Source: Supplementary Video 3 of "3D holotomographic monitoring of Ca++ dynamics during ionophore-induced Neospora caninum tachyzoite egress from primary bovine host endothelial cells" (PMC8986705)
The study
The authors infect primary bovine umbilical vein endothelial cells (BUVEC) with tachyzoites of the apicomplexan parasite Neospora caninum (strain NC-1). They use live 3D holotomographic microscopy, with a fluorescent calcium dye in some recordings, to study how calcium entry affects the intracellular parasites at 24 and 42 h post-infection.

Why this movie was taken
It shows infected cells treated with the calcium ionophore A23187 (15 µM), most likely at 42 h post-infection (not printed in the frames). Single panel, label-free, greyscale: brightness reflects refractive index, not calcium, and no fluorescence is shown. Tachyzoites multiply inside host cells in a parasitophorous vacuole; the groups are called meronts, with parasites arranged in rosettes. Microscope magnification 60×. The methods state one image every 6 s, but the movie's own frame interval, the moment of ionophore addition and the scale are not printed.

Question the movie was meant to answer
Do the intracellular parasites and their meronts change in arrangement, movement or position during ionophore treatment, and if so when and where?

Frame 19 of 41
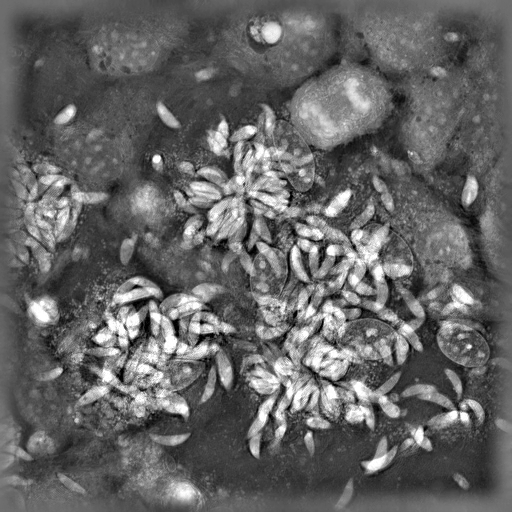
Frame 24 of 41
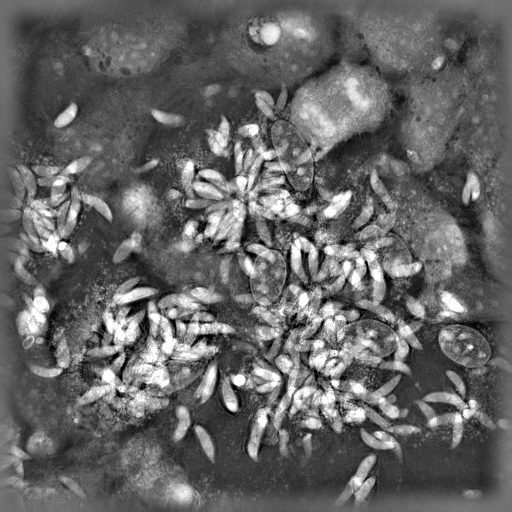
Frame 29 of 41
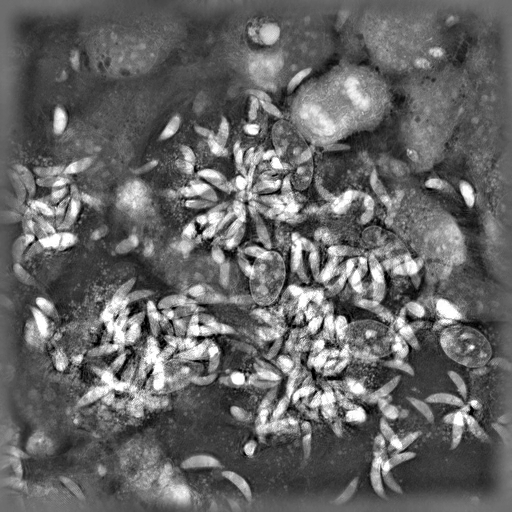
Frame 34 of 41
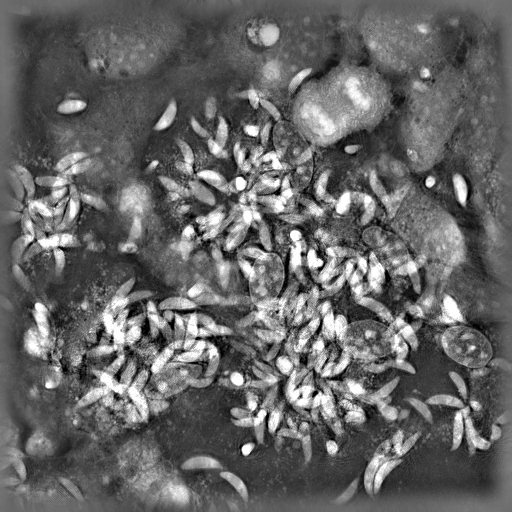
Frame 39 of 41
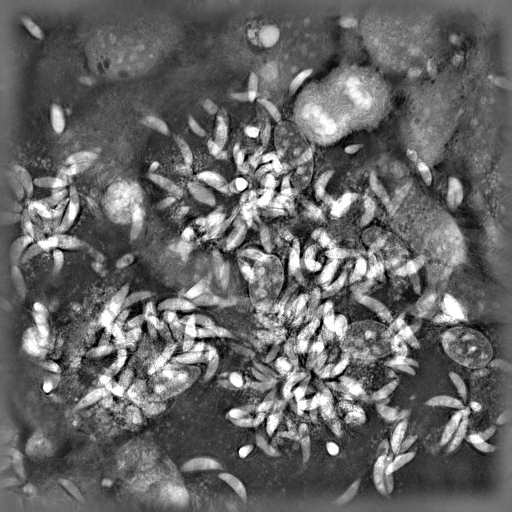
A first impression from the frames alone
Released tachyzoites form a lasting star away from the old rosette centre. Seen: parasite ends meet outside the former centre from about frame 17, gain arms, and remain joined to frame 41 while arms swing. The notes followed at least one arm held by its formerly outer end. Established: activated tachyzoites secrete adhesins, and sisters can be linked basally at a residual body. Inference: this could be a new end-to-end adhesion, perhaps through secreted or shed material, rather than a surviving sister link. It would oppose dispersal after successful egress.

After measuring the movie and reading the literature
Freed parasites share a lasting off-centre meeting point
In one of the parasite groups opened by a calcium drug in one movie, several Neospora parasites kept one end near a common spot about 8 micrometres from the old centre of their group for more than two minutes, but the flat image cannot show whether they stick to each other, to host-cell remains, or only overlap.

The tests that would decide the cause could not be run: there are no z-stacks to show whether tips meet in depth, no end markers, and no membrane marker. A chance control for convergence in this crowd was also not run. What follows is one star, from one rosette, in one movie.

When the ionophore breaks up the lower-right rosette, most parasites spread from a centre that still holds a small round body. A few share a second meeting point 7-8 µm to the right, at the edge of the cleared space beside granular host-cell remains. Outer ends already converge there by frames 9-11, earlier than reported. Around the hub an upper arm is found in 27 of 27 frames from 15 to 41 (about 156 s at 6 s per frame), and four arm directions recur in 12 of 12 frames from 27 to 38.

Two corrections are needed. The star is not one unbroken object: between frames 22 and 23 the hub correlation falls to 0.21, one of two left arms is lost, and a body appears on the right. Only the lower arms swing; the upper and left arms drift 2-4 px in 13 frames, as far as host nuclei do, though in different directions.

The proposed cause, new end-to-end adhesion, is not established. Its best support is one left arm whose inner end stays by the old centre while its outer end is at the hub (frames 10-17, at the hub to 22). In a rosette the inner end is basal, which argues against a simple surviving basal link for that parasite. Its neighbour slid back and returned, so contact was not firm, and after frame 23 no end can be assigned. Taper is no guide. The Methods describe average z projection, so overlap and upright parasites remain serious alternatives.

I favour stalled egress at a shared anchor of vacuole or host remnants (about 35%), over projection (28%), a satellite residual body (20%) and apical adhesion between parasites (10%). No membrane or pore is visible; this is inference.

The other 42 h movie showed pairs and clumps but no comparable star in sampled frames; the 24 h movie has no egress; the digital-stain movie crops it out.

The paper does not discuss it, though Fig. 3A at 02:12 shows it unmarked. The nearest known work describes basal residual-body links that collapse after ionophore. Ten searches of titles and abstracts gave no account of an off-centre star, which is weak evidence of absence.

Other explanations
1. Overlap in projection plus parasites standing on end, about 28%. For: Methods describe average-intensity z projection of the holotomographic stacks, the field is crowded, round bright hub spots look like end-on parasites, and upper and left arms hardly move, so their ends need not be joined. Against: four arm directions recur in 12 of 12 frames (27-38), and by eye the two lower arms turn about their hub ends.

2. Surviving basal link, such as a second residual body from a sub-rosette, about 20%. For: sisters are known to be joined basally, a small body of about 8 px lies in the hub in frames 17-22, and a basally held parasite tapers at the held end. Against: the one traced arm meets the hub by its outer end; nothing is known after frame 23.

3. New adhesion between parasites at apical ends through secreted material, about 10%. For: the one outer-end contact and the lasting hub; adhesin release under ionophore is established knowledge. Against: no end marker, no visible material, partner slid away and back, 0 of 2 repeats.

4. Mixed polarity or another cause, about 7%. A splice is unlikely: the whole-image jump is at frames 3->4, before the event.

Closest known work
Nearest, PMC5375643 (opened by passages): Toxoplasma sisters connected at posterior poles by the residual body and F-actin network; ionophore collapses the network within 10-60 s, and F-actin remains in the residual body as parasites leave. Same: sisters linked at one point, ionophore egress. Left as new: one Neospora example of a lasting convergence 7-8 µm away from the old centre, with one arm meeting it by its outer end.
PMC6372287 (opened): FRM3 at the residual body maintains basal communication; no extracellular star in the passages read.
PMC5473411 (opened): MIC2-null Toxoplasma rupture the vacuole but many fail to move out after ionophore. Same: incomplete dispersal; differs: mutant, no end-joined star in the passages read.
PMC4711953 (opened): conoid motor needed for egress; background.
PMC8986705 (source, opened).
Listed by search but not opened: PMC6785269, PMC6147133, PMC12075863.

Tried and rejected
Taper as a marker of apical or basal end: a known basally held parasite also tapers at the held end, and the script failed on the upper arm.
Thin waist as proof of squeezing through a pore: too long for one parasite.
Drift as proof of anchorage: similar size to nuclei, different directions, compatible with settling.
ESM 5 as a 3D test: star outside its view.
Lower cluster near (390,460) as a second star: members regroup between frames 22 and 28 and later lie side by side, no stable hub.
Splice at 3->4: real jump, but before the event.
Not run: chance control for convergence at other points.

